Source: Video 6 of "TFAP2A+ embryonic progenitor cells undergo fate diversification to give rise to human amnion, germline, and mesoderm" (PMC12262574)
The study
The authors plate single human pluripotent stem cells at low density in E8 medium, add 4% Geltrex (basement membrane extract) to the medium as an overlay, and follow differentiation over three days. They ask how amnion-like, germ cell-like and mesoderm-like cells are related.

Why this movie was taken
It follows living UCLA2 human embryonic stem cells carrying a TFAP2A-P2A-TdTomato reporter. Grey is phase contrast; orange-red is TdTomato, reporting TFAP2A expression. No inhibitor is described for this experiment. Spinning disk confocal, 10x objective, merged z-stack, one frame every 20 min; the printed clock runs from 21:00 to 67:20 (h:min), apparently time after overlay. No scale bar is visible. The cells were then fixed and stained at the same position, probably for ISL1 (amnion-like cells); the file numbering leaves SOX17 (germ cell-like cells) possible. That staining is not seen here.

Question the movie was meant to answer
Which cells express the TFAP2A reporter, when, and how do these cells and their neighbours change over time?

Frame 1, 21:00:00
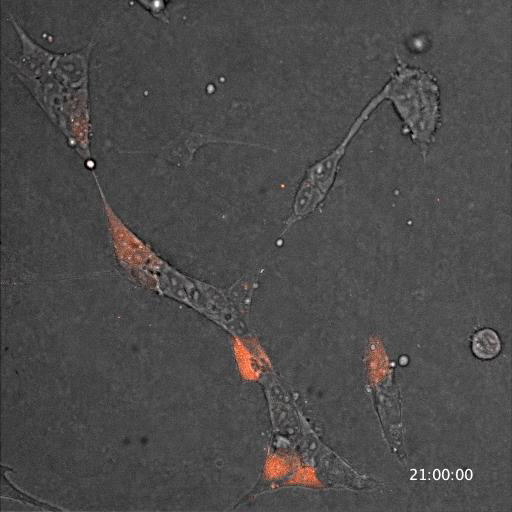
These are primed human pluripotent stem cells, which normally hold together as compact epithelial colonies through E-cadherin junctions and keep OCT4, SOX2 and NANOG on. Here they were plated sparsely and overlaid with basement membrane extract, whose laminin and collagen IV can engage integrins on exposed cell surfaces. TFAP2A is an early transcription factor of the amnion-like route, and in other human stem cell models BMP signalling switches it on, also in cells that can become germ cell-like. Because P2A releases TdTomato as a separate, stable protein, the reporter fills the cell, appears after transcription starts and can outlast it. The movie asks which cells take this step, and what they and their neighbours become.

At 21 h the choice is already under way and uneven. A few cells are strongly TdTomato-positive, others faint, yet they touch negative cells within the same thin, branching chains. Shared medium and overlay therefore do not give a uniform response; differences in local contact, signal exposure or timing probably contribute. Many positive cells lie at chain ends or margins, but one bright group sits mid-chain, and the spread cells near the top right are exposed yet negative, so edge position alone cannot explain expression. The cells are stretched and joined by thin processes, indicating adhesion and probably motility rather than compact colony growth.

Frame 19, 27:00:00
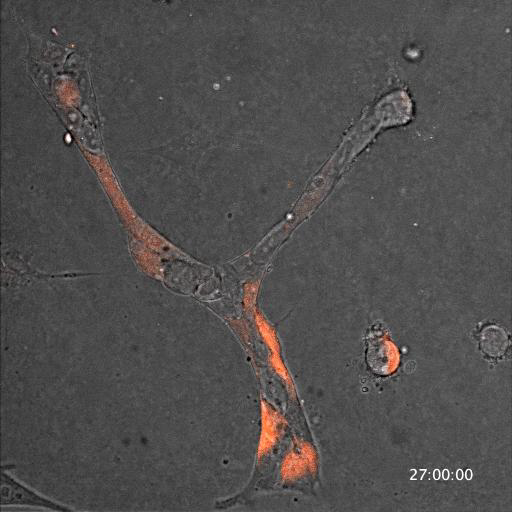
The cells are drawing separate groups together into a continuous branched cord, probably through actomyosin contraction acting across cell-cell adhesions. In the left arm, a moderately TdTomato-positive cell extends along the former thin bridge from about 24 h. In the right arm, the spread end cells round up by 23-24 h, then lengthen back into the arm as its bridge thickens. The straight, smooth cord edges fit tension, though force is not measured.

TFAP2A-positive cells are already dividing. The bright mid-chain cell draws itself into a compact oval at 24:20 and is replaced at 24:40 by two slender, equally bright cells end to end, which then lengthen along the arm. Activation also seems to be widening: TdTomato in the right arm, negative or barely detectable at 21 h, climbs slowly to a faint level by 26-27 h, so some negative cells were probably late rather than refractory.

The detached pair retracts with blebbing by 22 h, then compacts, with the positive cell curved against its negative partner. Hours of close contact have not equalised their reporter states.

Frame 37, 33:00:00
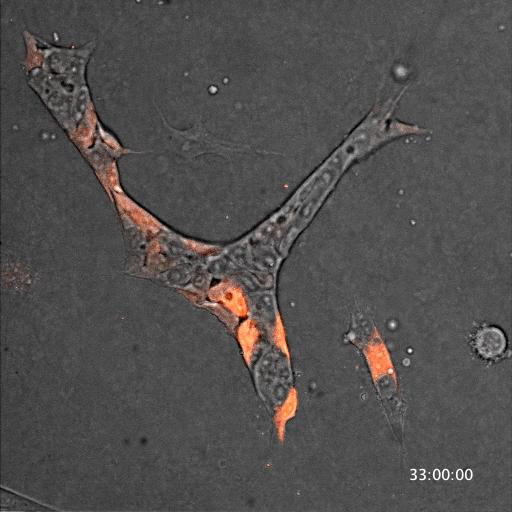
TFAP2A-positive and negative cells are beginning to segregate within the cord while positive cells keep dividing. In the lower arm, thin TdTomato-positive cells wrap the negative ones by 30:40, and by 33 h the negative cells form a compact core with bright cells along its flanks or tapering from its tip. Differences in adhesion or cortical tension could drive this sorting, but neither is measured; negative-cell proliferation could also crowd positive cells outward. Bright cells still cluster near the junction, so segregation is incomplete.

Two weakly positive left-arm cells round up at 29:20-29:40 and are pairs by 30:00, one daughter pushing out a pointed protrusion. The detached positive cell rounds at 31:20 and is two positive cells by 31:40, so reporter expression does not mean cell-cycle exit. That group stays rounded until 30:20, then re-spreads, with negative regions on both sides of the positive cells, so positive cells are not always outermost.

The lower arm loses its spread foot, rounds up around 31 h and shortens, consistent with contraction after its end anchorage releases. The right arm's faint TdTomato did not build up: by 33 h its shaft is largely negative, with signal at its tip, weakening my late-activation reading.

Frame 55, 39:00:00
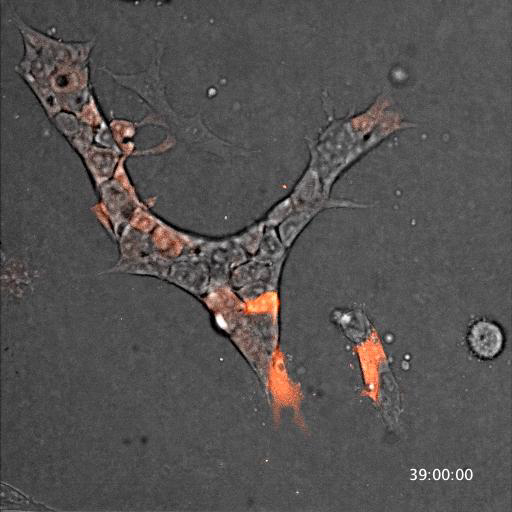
Brightly TdTomato-positive cells are behaving as motile cells that stay attached to the cord. The one at the lower tip fans out a broad, forked front while keeping contact with the arm. Another widens from the right flank, and by 37-39 h it wedges across the arm between negative neighbours. That weakens my core-and-flank sorting picture: positions are still being exchanged, and only the tip location persists. The detached positive cells also send thin processes along both sides of a negative neighbour.

The two bright cells on the lower arm's left side are lost one after the other. The upper falls to weak signal within 20 minutes, between 33:20 and 33:40; the lower thins to a sliver along the edge and is gone by 36:00. A stable protein cannot be switched off that fast, and a merged stack should not hide a bright cell behind dimmer ones, so movement out of the imaged depth or cell rupture fits better. A phase-bright body at this edge from 36:40 may be a dying cell.

Negative cells divide too: the thin cell between the two arms rounds at 37:20, is two-lobed at 37:40 and then re-spreads. Weakly positive cells bulge from the left arm and extend long processes, possibly starting to leave. Mostly negative cells near the junction become rounder with sharper boundaries, suggesting changing adhesion or tension. The right arm shortens and thickens, with weak signal again concentrated at its tip.

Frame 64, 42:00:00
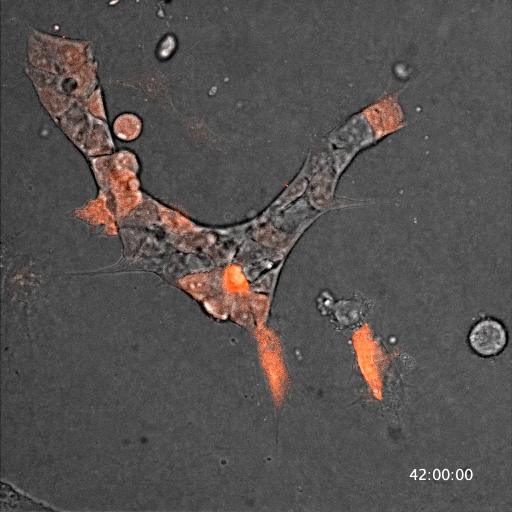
TFAP2A reporter output is now rising in previously dim cells. TdTomato strengthens across the left arm, in the lower-arm cells and in the right-arm tip, where it about doubles from 39:40 and positive cells form a sharply bounded cap against a largely negative shaft. The already bright detached cell stays nearly constant over the same hours, so this is a change in the cells and not in the imaging. Faint signal also emerges in the thin, spread cells beside the left arm. This revives late activation as an explanation, at least regionally, although TdTomato accumulation lags transcription.

Positive cells do not share one behaviour. The bright wedge cell moves inward and rounds up among its neighbours near the junction. The tip cell loses its forked front and becomes a spindle tethered by a narrow neck as the lower arm shortens, probably under cord tension. On the left arm, one cell spreads outward, while another withdraws its processes and rounds into a sphere beside the cord; detachment, mitosis or early death remain possible.

A bright sliver lies beside the phase-bright body at the lower arm's left edge from about 40:20 to 41:20, then vanishes. It could be a cell re-entering the imaged depth or a remnant of a dying one. In the detached group, the upper negative cell becomes ragged and blebbed, possibly dying, while its positive partner stays intact.

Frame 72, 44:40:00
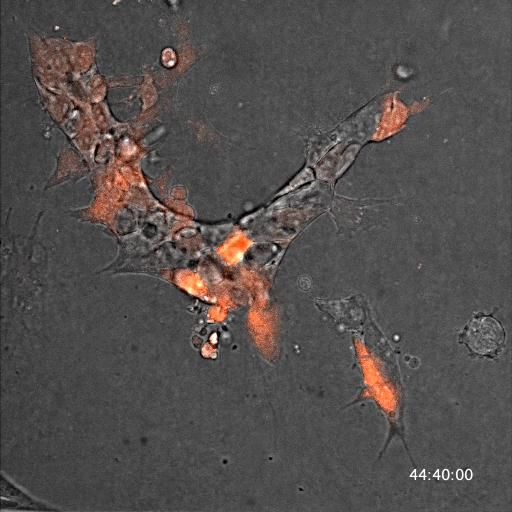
The cord is starting to loosen as TdTomato-positive cells divide, spread and emigrate along its left arm. The sphere beside that arm becomes two-lobed by 42:20 and two cells by 42:40, and by 43:00 positive cells lie flattened in its place, one reaching outward on long processes. This was therefore mitosis, not detachment or death. The outward-spread cell also rounds at 43:00 and re-spreads, perhaps another division. By 44:40 the arm's smooth edge is broken by spreading cells, and the right-arm cap sends out a process, suggesting that cell-matrix adhesion is gaining over cord tension.

Death is now clear at the lower arm: a fragmented, blebbing cluster appears by 43:40, and some pieces carry TdTomato, consistent with apoptotic extrusion. A strongly positive cell appears at the adjacent edge within the next hour, too quickly and too brightly for new expression. It probably comes back into the imaged depth as the arm flattens. The tip cell shortens toward the arm.

I was probably wrong about the detached negative cell dying: it smooths and re-spreads alongside its positive partner, which elongates.

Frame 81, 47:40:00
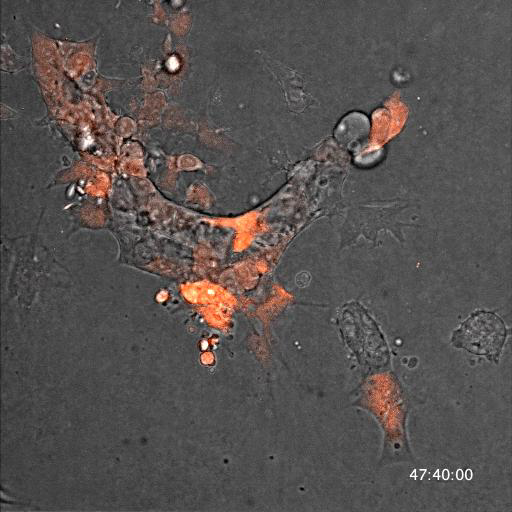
Strongly TdTomato-positive cells are still cycling. The bright cell near the junction rounds into a sphere at 46:40, is two equally bright daughters by 47:00, and by 47:40 the daughters have re-spread, with signal reaching along the cord's inner edge. Both inherit the reporter, so the positive population can grow by division as well as by new activation. The lower tip cell divides too: it is a bright sphere at 45:20 and two bodies by 45:40, which then spread and dim, as partitioning and thinning of a stable protein would predict without TFAP2A switching off.

Death continues in parallel. Fragments appear on the left arm's outer flank from 46:20, while positive neighbours scatter from its inner side. At the right arm, large, smooth, TdTomato-negative swellings appear between 46:40 and 47:00 beside the cap. They could be giant blebs, lytic swelling or whole negative cells rounding out of the arm, and in each case would weaken the cap's link to the shaft.

The detached cells now lie end to end, the positive one broader and dimmer, still distinct from its compact negative neighbours.

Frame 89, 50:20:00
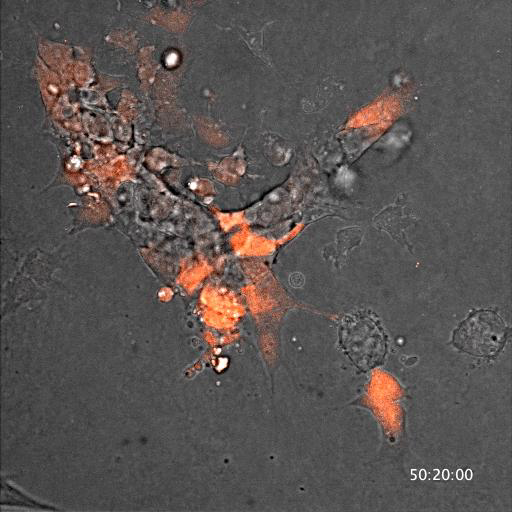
The cord is being remodelled at its junction by the newly divided, strongly TdTomato-positive cells. The daughters stay pressed together until about 49:00, then separate: by 50:20 one holds the inner edge while the other crosses the cord and sends a narrow process along the right arm's outer flank. Positive cells now lie between two largely negative masses, probably by crawling and exchanging junctions, so sister cells need not remain together.

A second bright cell emerges at the lower-left edge from 48:40, most likely uncovered or migrating, since it sharpens within an hour. Beside it, the large bright mass becomes granular and knobbly and its debris increases, suggesting that strongly positive cells are also dying. The dim lower tip daughters broaden, reach toward the detached negative cell and regain TdTomato: their summed signal rises by about half after 48:00, so TFAP2A output probably continues after division.

The large right-arm swelling subsides, while the other separates as a smooth rounded body that persists beside the cap, as a released negative cell might. The cap elongates and stays attached, so its link survived better than I suggested. The detached positive cell contracts and brightens at 50:20, which may reflect thickening rather than new expression; its negative neighbour rounds up and remains negative.

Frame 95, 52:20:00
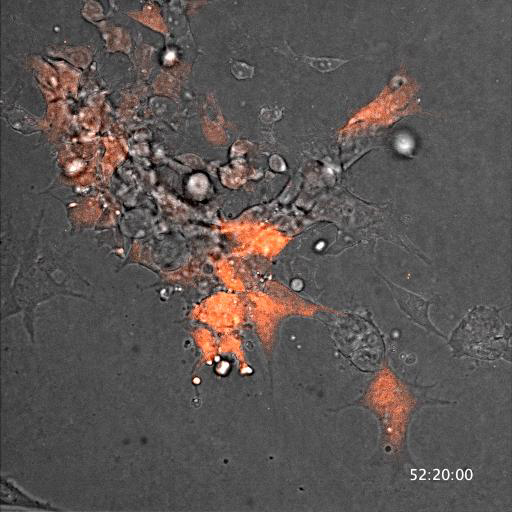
Cells both with and without TdTomato are dividing as the cord loosens into individual cells. A free negative cell between the two arms rounds by 51:00, lengthens at 51:20 and is two cells by 51:40; a thin, spread negative cell farther out probably does the same. A detached positive cell forms two bodies at 50:40, which re-spread and send out fine processes. Its brightening at 50:20 was therefore probably mitotic rounding. Proliferation does not by itself favour either reporter state.

The junction sisters retract their flank process and pack together again, so I overstated their separation. The bright lower-left cell dims and disappears by 51:20; a bright strip then appears beneath the sisters, perhaps the same cell displaced inward. Positive cells now nearly link junction to lower mass, which stays intact on tapered feet, weakening my death reading.

The lower tip daughters keep brightening, reaching about two and a half times their summed signal at 48:00. Since they spread rather than thicken, continued TFAP2A expression fits better than shape change, though some of the first gain lies beside the bright mass, where overlap could add. They broaden their contact with the detached negative cell, while negative cells beside the right arm spread out, so dispersal is not limited to positive cells.

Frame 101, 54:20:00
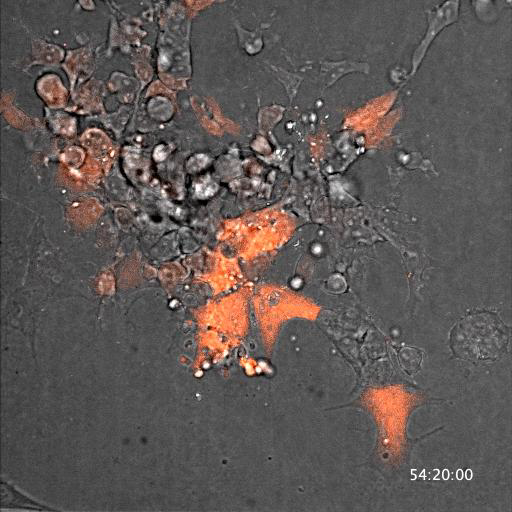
The cord is giving way to separate cells and small patches, although the strongly TdTomato-positive cells are drawing together. The strip beneath the junction sisters widens from 53:20 and almost bridges to the lower mass, probably by spreading along shared contacts. The lower tip daughters now rival that mass in brightness, with about three times the summed signal they had at 48:00, so dim cells can rejoin the strongly positive group. Around them, weakly positive and negative cells round up and separate, suggesting that cohesion differs among cells and is not set by TFAP2A alone.

The detached negative cells flatten into a low patch. The positive cells on either side exchange pointed contacts for broad, blunt borders with concave free edges, as expected of cells under tension. Touching and adhesion still do not equalise reporter state.

A negative cell beside the junction stays spherical until about 53:20 and is replaced by two apposed domes by 54:20, so it probably divided. The rounded body beside the right-arm cap spreads out processes from 54:00, so that swelling was probably a living, nearly negative cell. Debris erupts on the cap's inner side from 53:40, and one TdTomato-positive foot of the lower mass rounds into bright fragments by 54:20. I was therefore too quick to discount death there, though it looks local.

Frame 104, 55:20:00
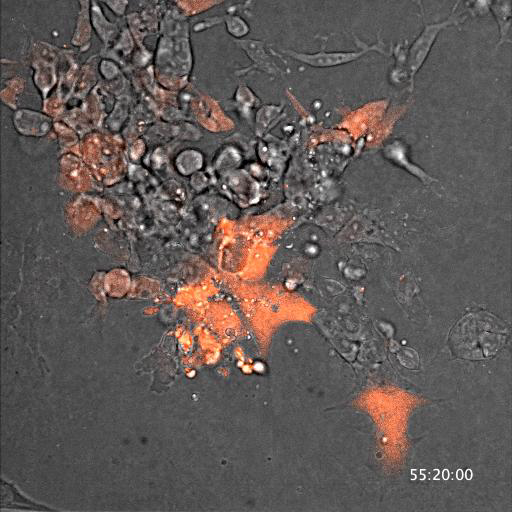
The strongly TdTomato-positive cells have closed most of the gap between the junction and the lower mass, probably by spreading over and along one another. The cleft beneath the middle strip is lost by 55:00, although a diagonal boundary persists at 55:20, so this looks like joined, still separate cells rather than fusion. A weakly positive or negative round cell, small at 54:20, becomes framed by a thin bright rim by 55:20. Positive cells probably wrap or overlap it; the merged z-stack cannot show engulfment.

Death is spreading along the lower mass's left foot, where bright cytoplasm breaks into lumps and fragments, so it is less local than I suggested. Beside it, a ragged, TdTomato-negative sheet emerges, perhaps a cell spreading out from underneath.

Elsewhere, a left-arm positive cell is flattened at 55:00 and spherical by 55:20, possibly entering mitosis. Outlying negative cells stretch into spindles with long processes, a mesenchyme-like, probably migratory shape, though shape alone does not establish mesoderm identity.

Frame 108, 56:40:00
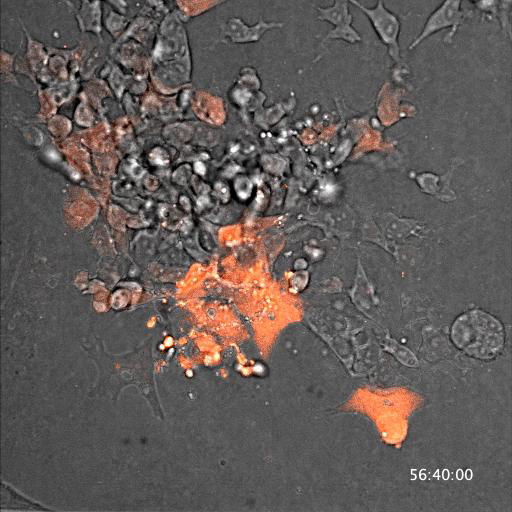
Cells at every TdTomato level are still dividing or loosening contacts, so the cord is losing cohesion as it gains cells. The left-arm sphere was indeed mitotic: it becomes two apposed rounds by 55:40, and by 56:00 one product flattens outward. Several weak or negative cells higher in that arm are also spherical at 56:20 and smaller or angular by 56:40, so probably divided too.

In the detached positive group, one part rounds abruptly at 56:20 while the other stays spread, showing that they are separate cells. Mitosis is likely, but the small blebs at 56:40 leave death possible. The right-arm cap resolves into two dimmer bodies, by division or by separation of overlapping cells.

The bright rim loses its round occupant by 56:00, so transient overlap now fits better than engulfment. The left foot keeps fragmenting, probably by apoptosis, yet its bright neighbour stays smooth-edged. The ragged sheet beside it becomes a slender, nearly negative cell with long processes, supporting emigration from underneath.

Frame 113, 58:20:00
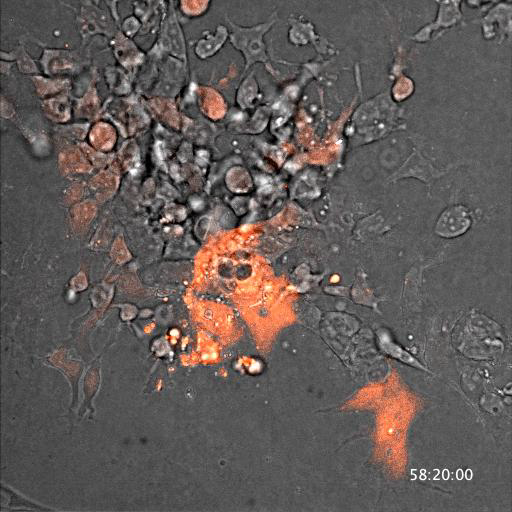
The strongly TdTomato-positive mass is enclosing a rounded region without TdTomato. This begins as a small dark spot, is a full disc by 57:40, and by 58:20 has split into two main lobes. A negative cell lying over or under positive cytoplasm should still show reporter in the merged stack, so the TdTomato looks displaced. A trapped negative cell, perhaps dividing or breaking up, fits, but so does a large vacuole. My preference for transient overlap was therefore too general, although a neighbouring round cell is again only briefly rimmed.

The detached positive cell's rounded part re-spreads from 57:20 into a long foot, ruling against death; mitosis remains likely but no daughters are clear.

The right-arm cap comes apart: its lower part contracts, then branches, while its upper part rounds up. Two weakly positive cells crawl out at lower left. The slender cell beside them rounds at 57:00 and then turns lumpy, probably dying.

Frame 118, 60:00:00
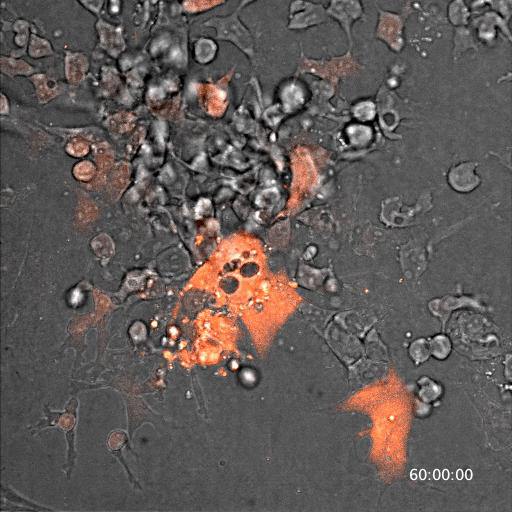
The strongly TdTomato-positive mass is probably vacuolating. The dark region I thought might be a trapped negative cell keeps dividing and rearranging, and by 59:20 it has become several smooth-walled, empty-looking ovals sharply bounded by reporter-filled cytoplasm. Fluid-filled vacuoles, perhaps from macropinocytosis or endosomal swelling, now fit better, though the merged stack cannot prove it. Stress may contribute: the neighbouring cell on the lower left, smooth at 58:20, becomes lumpy and fragments at its edge, so death is spreading, while the cell on the right stays intact.

Division continues at low and undetectable reporter levels. A weakly positive left-arm cell rounds at 59:40 and is two by 60:00; a negative sphere beside the right arm, present from 58:40, and a rounded cell near the detached group also become pairs. The two lower-left emigrants round up on long processes at 60:00, probably entering mitosis.

The right-arm cap's lower cell rounds by 59:00, then stretches along the cord's flank, as its weakly positive neighbours spread and move away.

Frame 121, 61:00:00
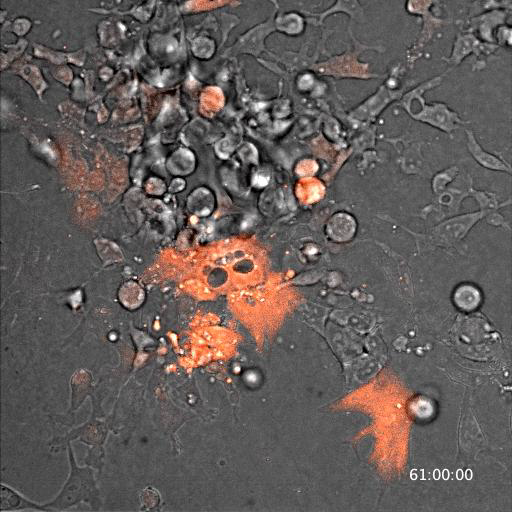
Reporter-positive and negative cells go on dividing, and the right-arm cap now gives a clear case. Its lower cell spreads at 60:20, rounds into a large ovoid by 60:40 and is two touching TdTomato-positive spheres by 61:00, so marked reporter accumulation still does not mean cell-cycle exit. Another positive cell higher in the cord becomes spherical at 61:00, probably entering mitosis. A negative cell to the right splits by 60:20, and its products lengthen within another 20 minutes. The recent left-arm daughters flatten into a dim patch, as expected when a stable reporter thins out.

The strongly positive mass is parting into healthy and dying cells. The vacuolated cell spreads a broad edge leftward by 60:40 while keeping its large vacuoles, so vacuolation is not simply a sign of imminent death. The fragmenting neighbour pulls away, opening a gap.

I was probably wrong about mitosis in the two lower-left emigrants: they re-elongate by 60:40 without clear daughters, so their rounding was more likely part of crawling.

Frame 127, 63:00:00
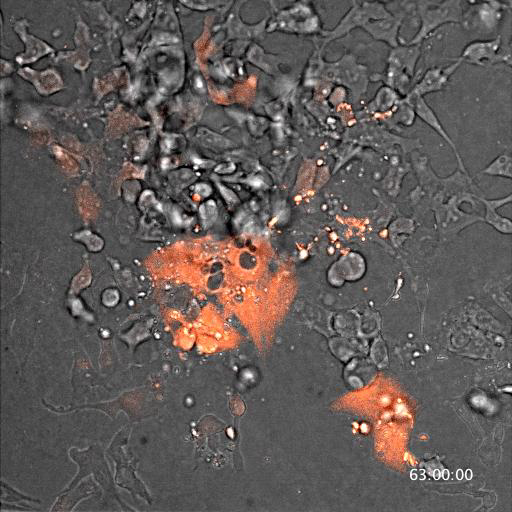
The two new TdTomato-positive daughters of the right-arm cap die almost together. They have separated and flattened by 61:20, still tapering toward each other, but by 61:40 both are clusters of rounded blebs that then scatter as fragments. This looks like apoptosis; the shared timing suggests an inherited cause, such as mitotic damage or death signalling begun in the mother, although light stress remains possible. TFAP2A-positive cells can therefore gain number by division and lose it again within an hour.

The sphere higher in the cord does divide, and its bright products elongate. The reporter-negative sphere beside the cap, and others farther right, also become pairs. Meanwhile, spindle-shaped cells replace many rounded ones in the cord core, probably through renewed spreading.

The vacuolated cell persists and closes most of the gap to its lumpy neighbour, which swells into smooth, TdTomato-filled lobes by 62:40; my separation into healthy and dying cells was premature, though terminal swelling is possible. The detached positive group starts to shed material: where it held a curved process at 61:40, a clump of TdTomato-filled bodies lies at 62:00, and more line its other edges by 63:00. No other bright cell is near, so they probably come from the group itself, by fragmentation of one cell or its processes. Rounded bodies without reporter also settle over it.

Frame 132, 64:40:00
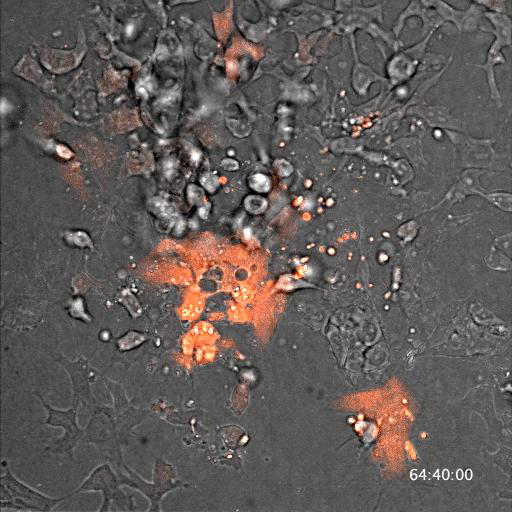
Cells across the reporter range are still dividing. A weakly TdTomato-positive cell beside the former cap becomes a sphere at 63:20, is two spheres by 63:40 and then flattens, with no immediate death like that of the cap's daughters. That failure was therefore not shared by all reporter-positive divisions here. In the cord core, a negative sphere present from 63:40 becomes two apposed ovals by 64:40.

Within the strongly positive mass, two cells round up together. Its smooth right side forks by 64:00, and at 64:20 two equally bright, full-sized spheres stand apart, one in place of the right prong and one above the lumpy remains on the left. By 64:40 both give way to irregular, granular bodies. Abrupt loss of matrix adhesion or shared contraction could do this; mitosis or early death of either is possible, but no daughter pairs are seen. The lumpy neighbour below pulls away as a grape-like cluster, supporting a terminal course.

In the vacuolated cell, cytoplasmic strands split one large vacuole and a single round one remains by 64:40, as fusing and dividing membrane compartments would do. Reporter-filled bodies persist along the edges of the detached positive group while its remaining cytoplasm stays spread, so fragmentation is partial.

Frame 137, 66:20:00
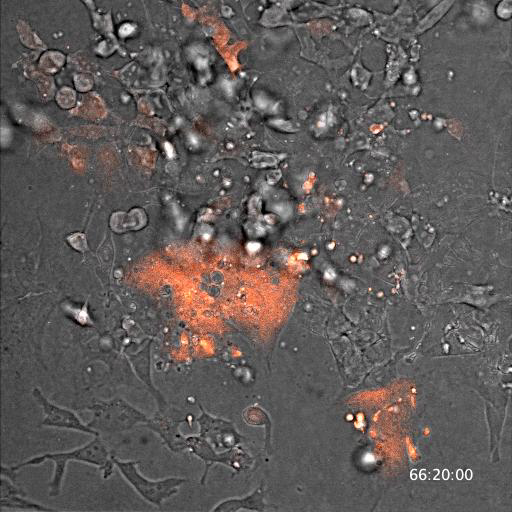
The strongly TdTomato-positive mass is flattening into one nearly continuous patch. Its central gap narrows by 65:00 and is largely closed by 65:20, while its granular bodies give way to smooth cytoplasm. The two cells that rounded at 64:20 have therefore probably re-spread rather than died, and without visible daughters a transient contraction fits at least as well as mitosis. Vacuoles shrink into a cluster of smaller compartments but persist. The grape-like cell is drawn against the patch and reduced to bright lumps at its lower edge, probably terminal remains that living neighbours are spreading over.

Division continues outside it. A TdTomato-negative sphere on the left, round by 65:00, shows a plate-like line, probably metaphase chromosomes, at 65:40-66:00 and is cleaving by 66:20. A large negative ovoid on the right becomes two cells by 65:20, and weakly positive left-arm spheres at 66:00 give way to more, smaller ones.

The thick cord core thins into separate cells, so its cohesion is nearly gone, while negative cells at lower left spread into linked, mesenchyme-like shapes.

